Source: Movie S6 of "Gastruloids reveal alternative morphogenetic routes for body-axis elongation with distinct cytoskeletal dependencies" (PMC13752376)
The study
The authors grow gastruloids, aggregates of mouse embryonic stem cells used as a model of posterior body-axis formation, either free-floating or on matrix-coated glass, and test how substrate and cytoskeletal inhibitors affect their shape and cell behaviour.

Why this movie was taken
It follows cell divisions at the tip of a gastruloid plated on laminin, in 50 µM CK666, an inhibitor of the Arp2/3 complex (an actin nucleator needed for lamellipodia). Movie S5 is the untreated counterpart. Cells carry GPI-GFP, which labels the cell membrane (shown in white/grey). Single panel, confocal. Overlaid marks are annotations, not fluorescence: green circle, mother cell before division; orange triangles, daughter cells. Daughter pairs were identified by hand; all detected divisions are displayed together at the end. Filmed between day 4 and day 5 of culture; the methods give 5 min steps for live confocal imaging, but exact start and end times are not stated. A frame number is printed on top. Scale bar 100 µm.

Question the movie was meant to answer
Where do cells divide in this tissue, and how are the divisions oriented relative to its long axis, when Arp2/3 is inhibited?

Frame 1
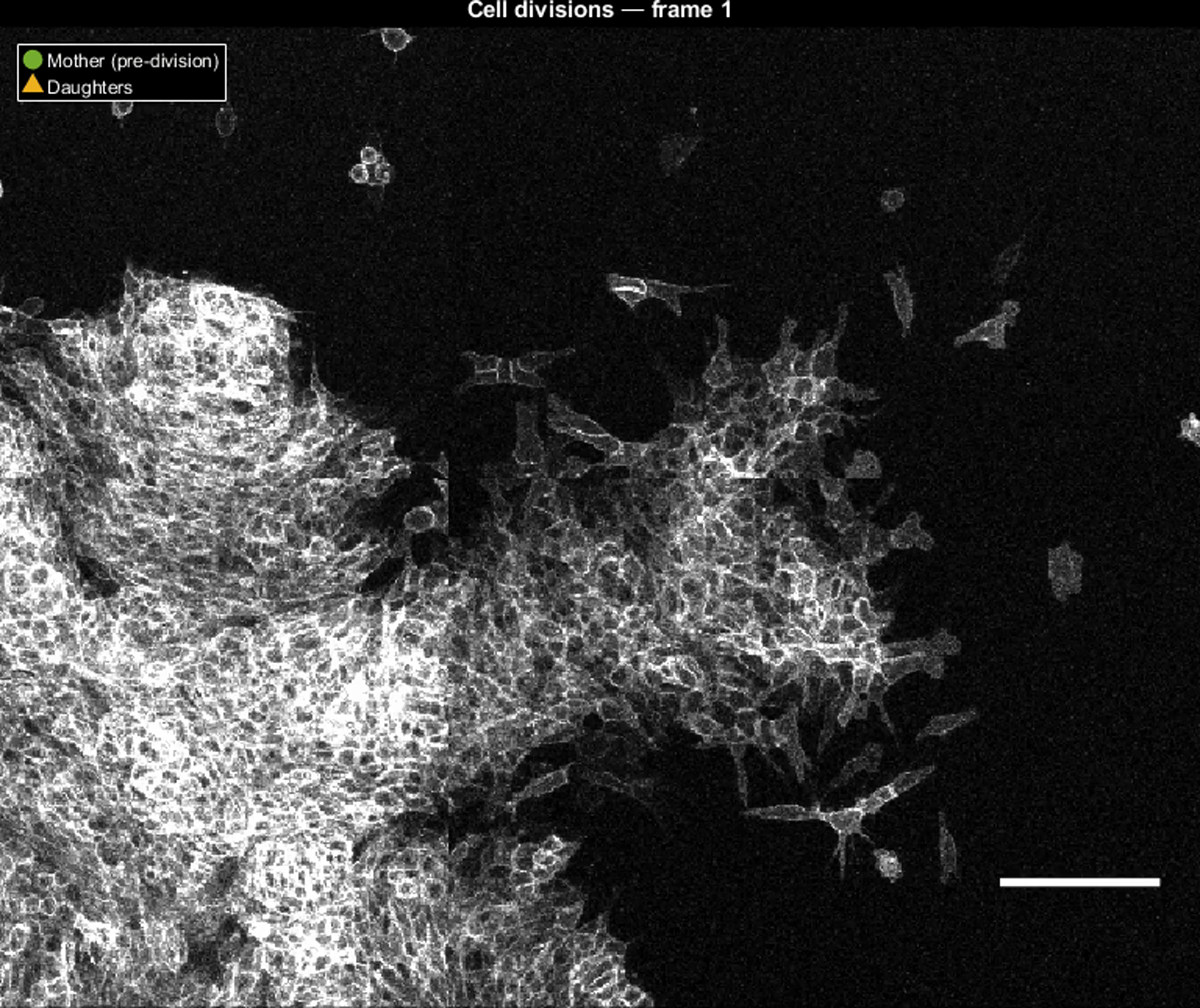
A gastruloid is an aggregate of mouse embryonic stem cells that models the building of the posterior body axis, and this one has spread onto laminin, which cells can grip through integrins. Its body is a dense, probably multilayered sheet in which GPI-GFP outlines closely packed cells. From it extends the tip, a looser lobe where cells are separating, with gaps between them and single cells or small groups already out on the matrix.

Migrating cells normally push forward with broad lamellipodia, built from actin branched by Arp2/3. With CK666 blocking that branching, cells at the margin send out narrow, finger-like or forked extensions, and many detached cells are spindle-shaped. This fits protrusion by unbranched actin; fibroblasts that lose Arp2/3 also spread, using many filopodia (PMC7882613). Spindle-shaped detached cells also occur in the untreated Movie S5, however, so that shape alone cannot be credited to the drug. Cells have nevertheless left the tissue, although when they did so relative to drug addition is unknown.

The experiment asks whether proliferation is concentrated at the tip and whether daughters separate along the long axis, which could help lengthen it. In other tissues, elongated cells often divide along their own long axis, so altered shape or tension could shift orientation. No division is marked yet; the straight breaks in the tissue are image-tile seams, not boundaries.

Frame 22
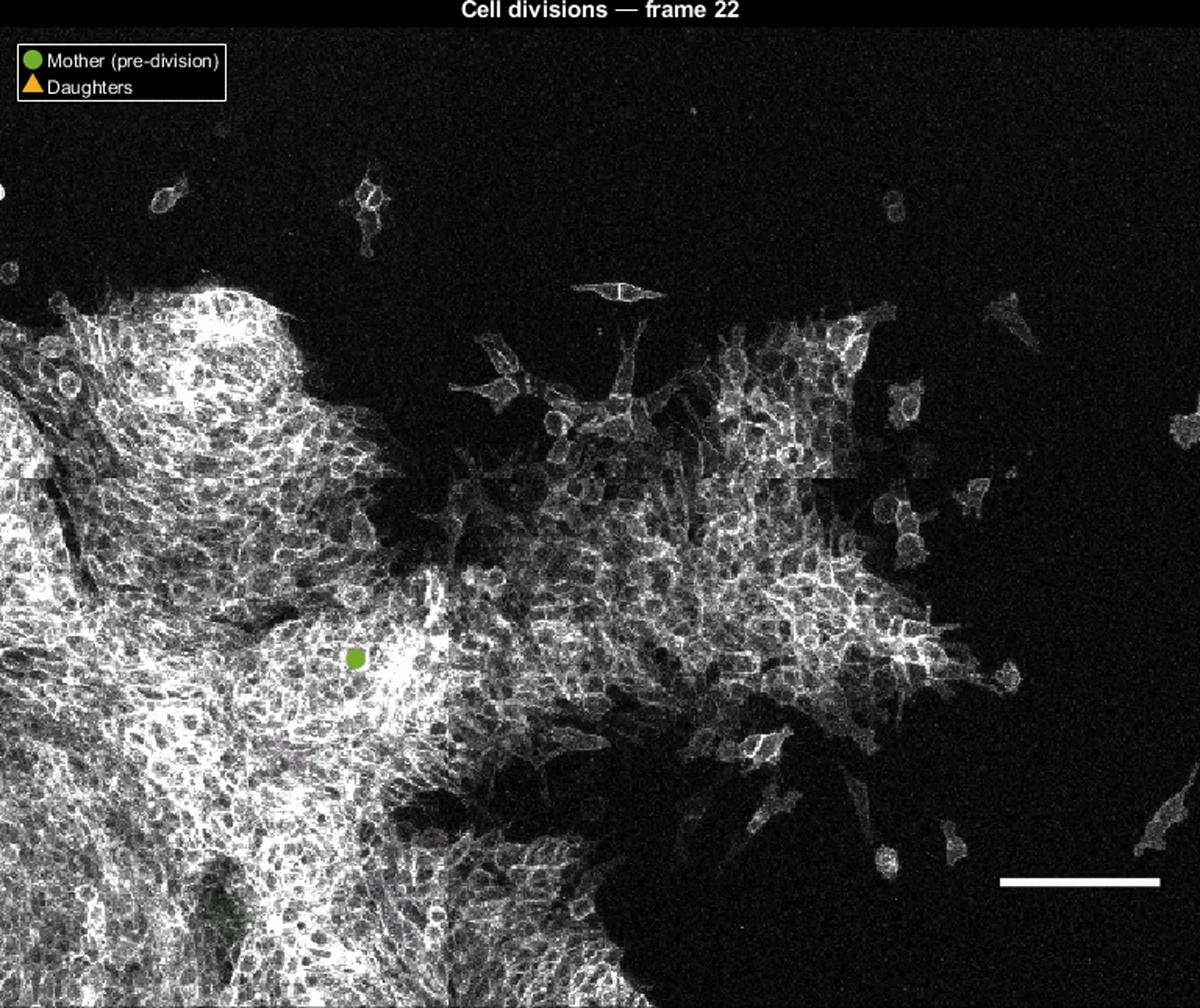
Cells keep dividing with Arp2/3 inhibited, as expected if mitotic rounding and the cleavage furrow rely mainly on formin-built actin and myosin; in HeLa cells CK666 likewise leaves progression through cytokinesis intact (PMC4110400). Nine of the ten pairs marked so far lie in the dense body and toward the base of the tip, as does the current mother. One was in the looser lobe, where a bright membrane ring surrounded the rounded cell. The body holds more cells, so this does not yet show a higher division rate there. Orientation is broad from the start: four pairs separated within 30° of the tip's long axis, four nearly across it and two between.

The tip itself reorganises more than it advances: narrow processes extend and retract, and cells at its margin exchange contacts, while the front gains only about 10 µm. Outside it, a cluster of round cells has flattened and sent out thin processes, so cells can still spread on laminin, probably using integrin adhesion and unbranched actin. Without an untreated tip matched in stage and timing, slow advance cannot be assigned to CK666.

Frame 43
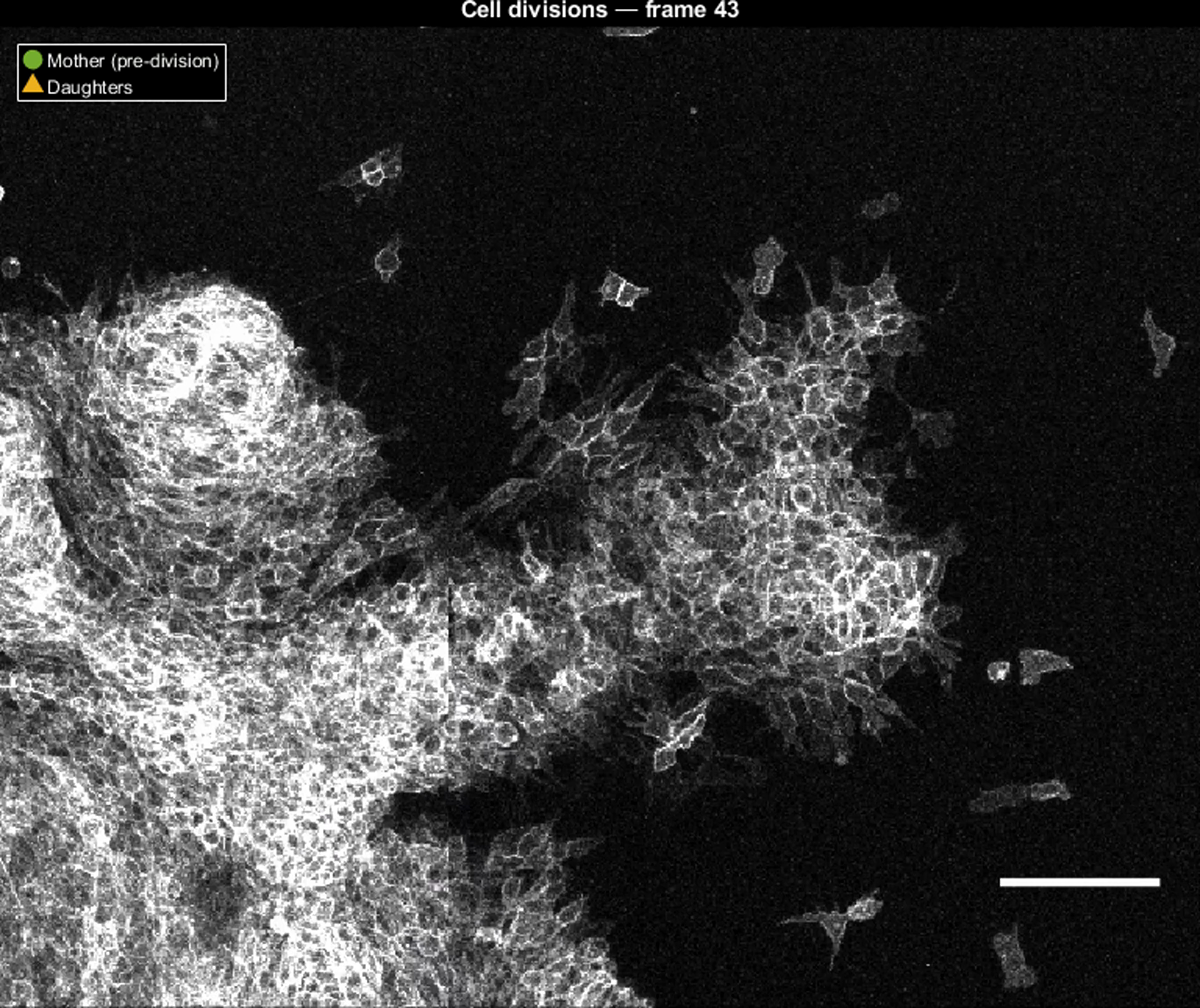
Divisions now occur well into the tip: five of the twelve pairs marked in this stretch lie there, from the centre to near its distal end and on its lower flank, while the rest are mostly at the base. The mother marked at the base at the start gave two daughters within three frames, about 15 min, so cytokinesis completes in CK666. Daughters separate along, obliquely to and across the long axis: four pairs lie within 30° of it, six are oblique and two nearly across. That argues against strongly axial division, but the sample is small.

Meanwhile the tip reshapes more than it lengthens, its front gaining roughly 15 µm. Its distal spike withdraws and cells there gather into a compact, strongly outlined group, while cells on the upper flank stretch into aligned spindles as a gap opens beside the neck. The body's upper lobe also rounds up. Probably cell–cell adhesion and myosin contraction limit spreading here, although local piling up of cells could look similar. Detached cells still change shape and relocate, so motility persists.

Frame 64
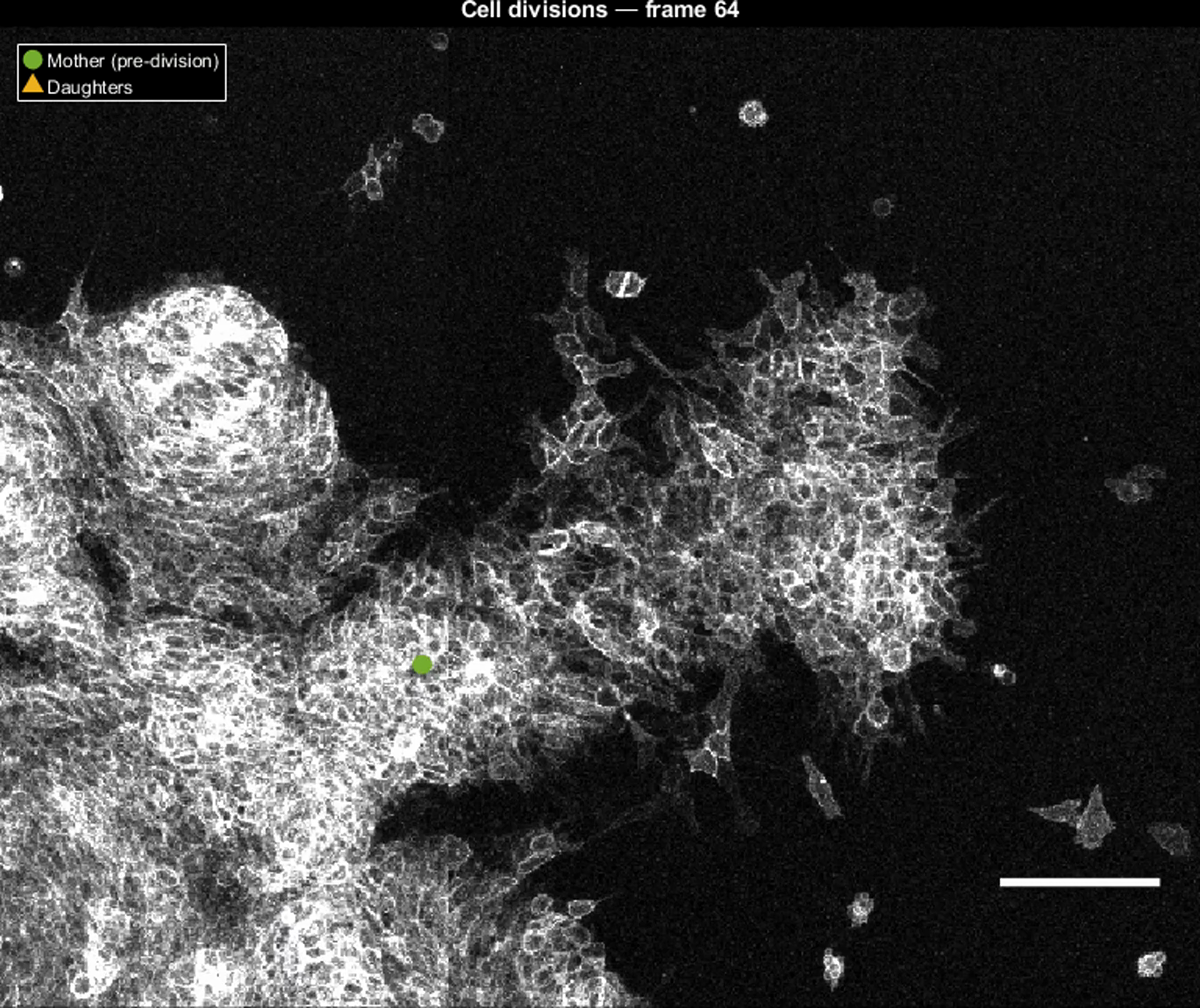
The tissue keeps proliferating along its whole length, with daughters marked in the body, the tip base, the neck, the tip centre and the distal margin, and a new mother now at the base. CK666 therefore neither halts division nor confines it to one zone here. Orientation is mixed: of eleven pairs, three, including ones in the tip centre and neck, separate close to the tip's axis, three are oblique and five, including the distal pair, lie nearly across it.

The tip gains ground slowly, its distal margin moving out by about 25 µm in roughly 1.7 h. Its margin cells extend fine processes, while a notch opens on its lower flank and neck cells curve around a dim area with strongly outlined contacts. In the neck beside its base, membranes also begin to converge on one bright spot. The body's upper lobe becomes smoother and more rounded as a cleft deepens beneath it, which supports continued compaction, probably driven by cortical tension and cell–cell adhesion. A detached pair rounds up but keeps its bright shared contact, so cohesion outlasts its spreading. Other isolated cells are also round; mitosis, weakened adhesion or dying cells could each explain that.

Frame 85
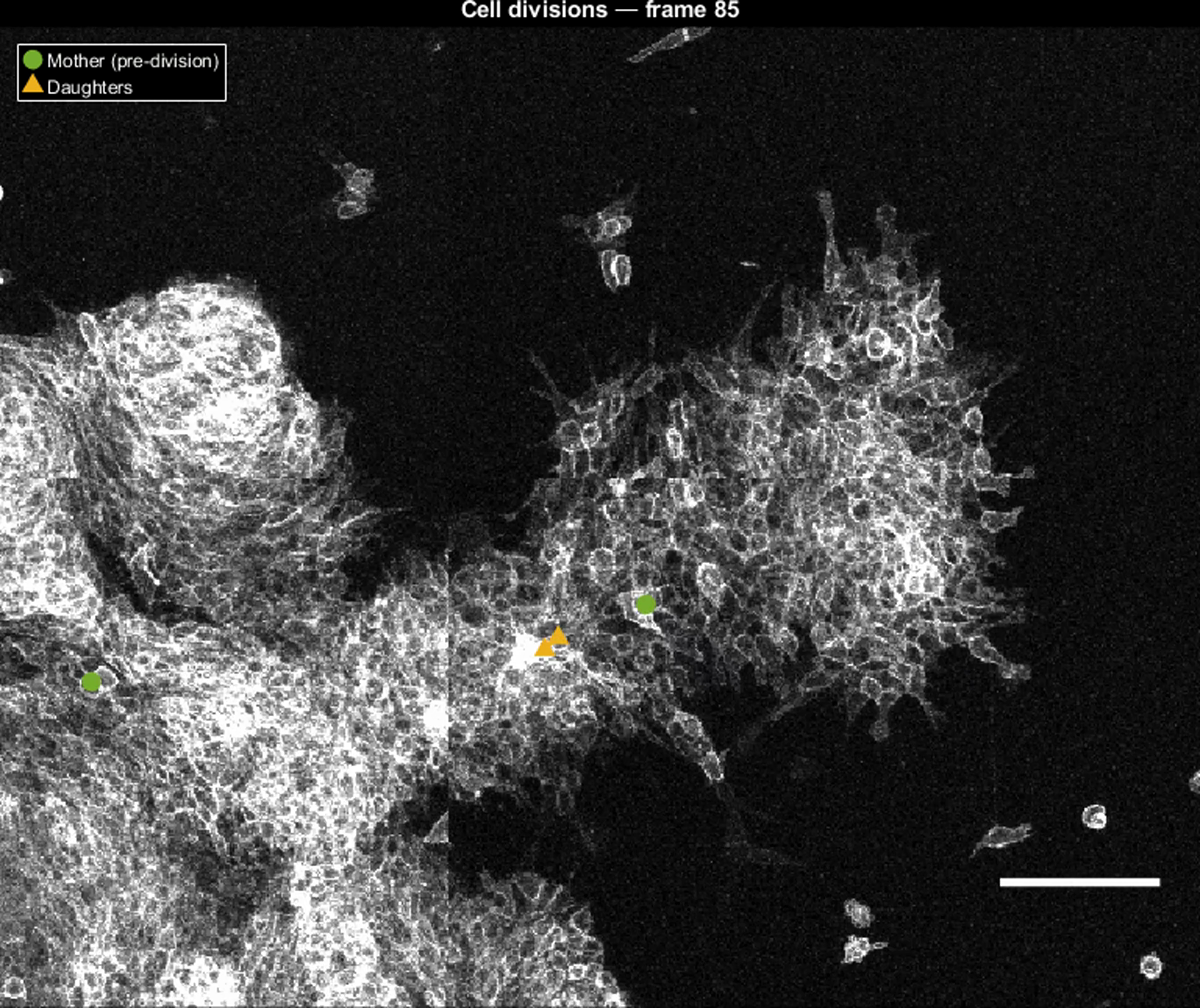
The tip gains ground faster: its distal margin moves outward by roughly a third of the scale bar, about 30 µm. The margin cells lead with narrow, radiating processes, so the tissue can spread on laminin with Arp2/3 inhibited, probably by adhesion and unbranched actin, with pushing from cells behind as an alternative. Behind them a star-shaped cluster, where neck cells converge on a bright centre, becomes distinct and travels about 35 µm toward the tip, so the neck moves along with the front. On the upper flank a strand of cells breaks early: its outer cells are left on the matrix while its inner cells rejoin the tip, so adhesion and detachment compete there.

Proliferation continues, with nine of twelve newly marked pairs in the body, base, neck and upper flank, and three in the tip, one of them on the distal margin. Orientation stays mixed: three pairs lie near the tip axis, six oblique and three nearly across. Some unmarked round, bright-edged tip cells may be mitotic, so the marks could undercount distal divisions.

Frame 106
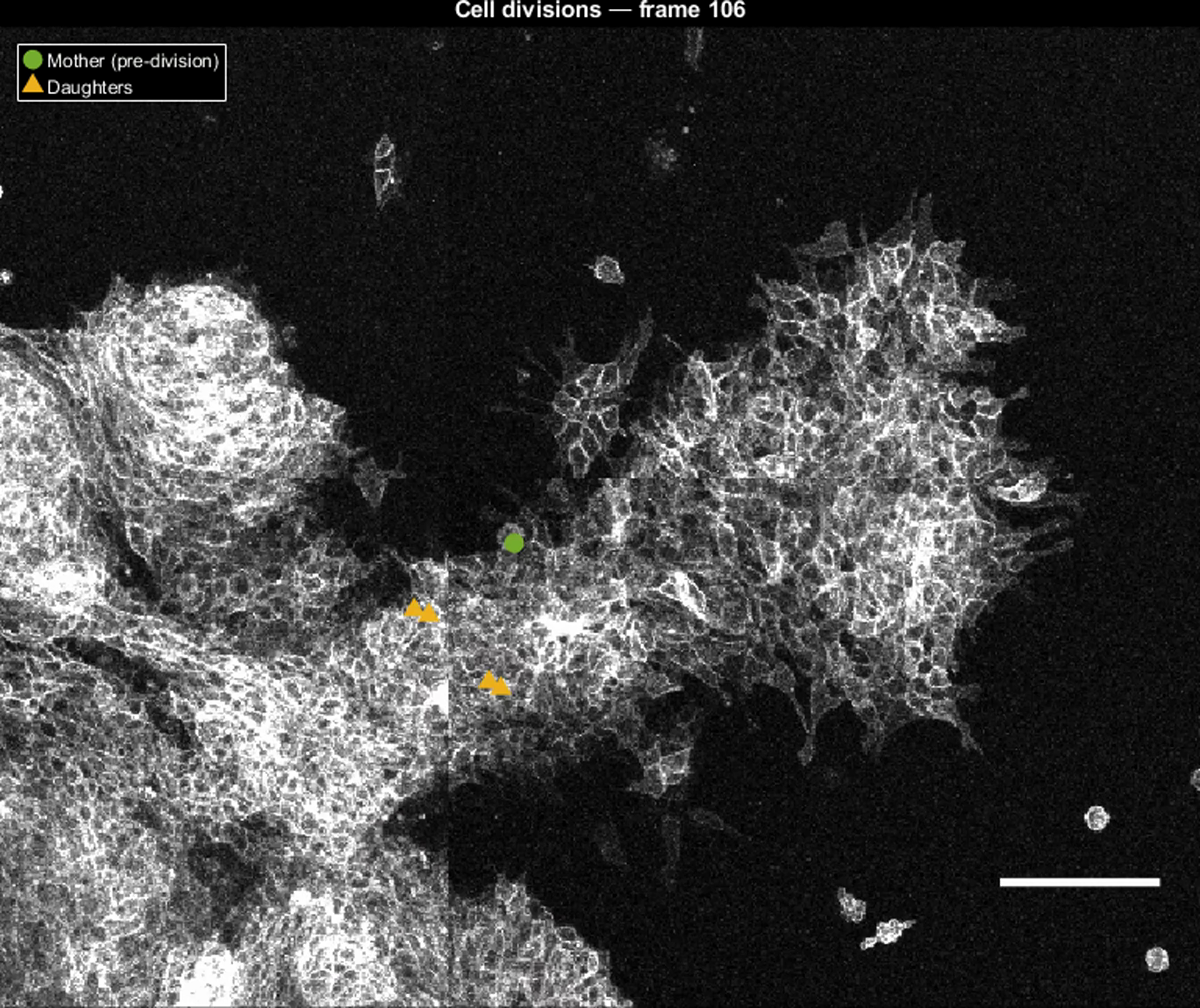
The upper flank of the tip sheds cells as a group: a gap opens beside them, they arrange like a rosette around a common centre, then flatten into a small island with strong shared contacts. Cell–cell adhesion therefore holds while the island's link to the tip thins, a contrast with the earlier strand that broke apart. Inward convergence probably reflects shared contractility, perhaps with early epithelial polarity, but GPI-GFP shows neither directly.

The distal front advances unevenly, by about 15 µm on average: its lower part holds position while its centre and upper corner push out. On the lower distal margin, concave edges hang between pointed cells, which suggests a tissue under tension between adhesion sites. In the body a slit opens beside the tip's base, which fits tension there too.

Eleven of fourteen newly marked divisions are again in the body, base and neck; the other three are in the tip, two of them well toward its distal end. Six pairs lie close to the tip axis, six oblique and two nearly across it, so orientation stays broad. Unmarked tip cells round up and one loses its ring again within the interval, which fits mitosis and strengthens the concern about undercounting.

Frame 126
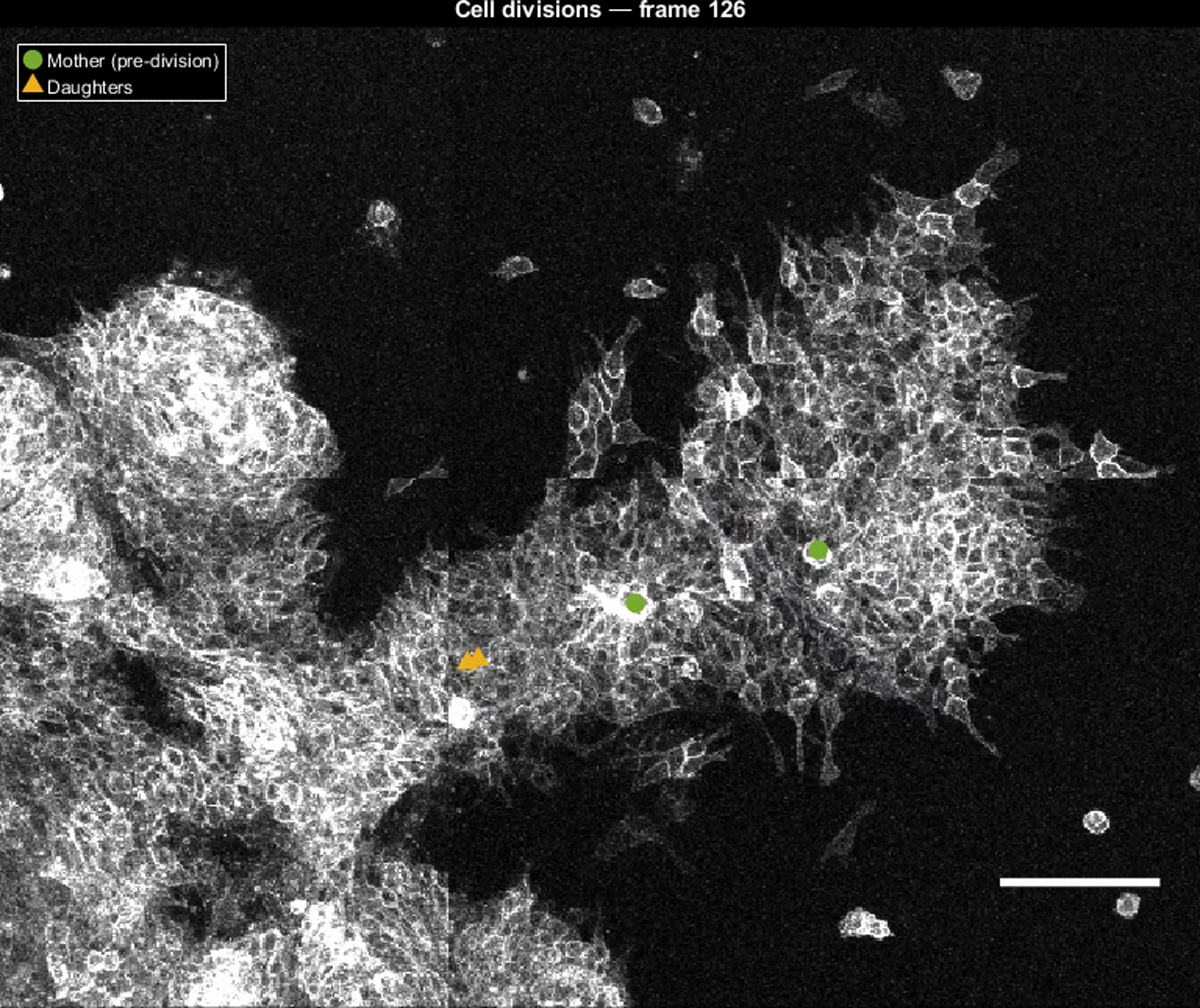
Neck and tip move outward together. The neck's star-shaped cluster shifts steadily by about 35 µm while isolated round cells nearby barely move, so this is tissue flow rather than stage drift, and the distal margin gains roughly 30 µm. The bright group at the neck's base advances less, so the neck is drawn out. Meanwhile the cleft beside the body's upper lobe deepens and the slit beside the base widens. Cells at the tip probably pull on adhesions that follow, or the body pushes from behind; the images cannot separate these.

At the upper distal corner, cells advance as a short chain. Its leader breaks away and others extend behind it. The shed island stretches from a rosette into a narrow file; its outer end sends processes to a cell already isolated on the matrix, which touches them and moves off again.

A tip-centre cell rounds into a bright ring before being marked as a mother, supporting mitosis for at least some such cells and partly easing the undercounting concern. Another mother is marked within the cluster. Seven pairs divide in this stretch, in the base, neck, upper flank and tip centre: two lie near the tip's axis, one oblique and four steep to it, too few to show a shift.

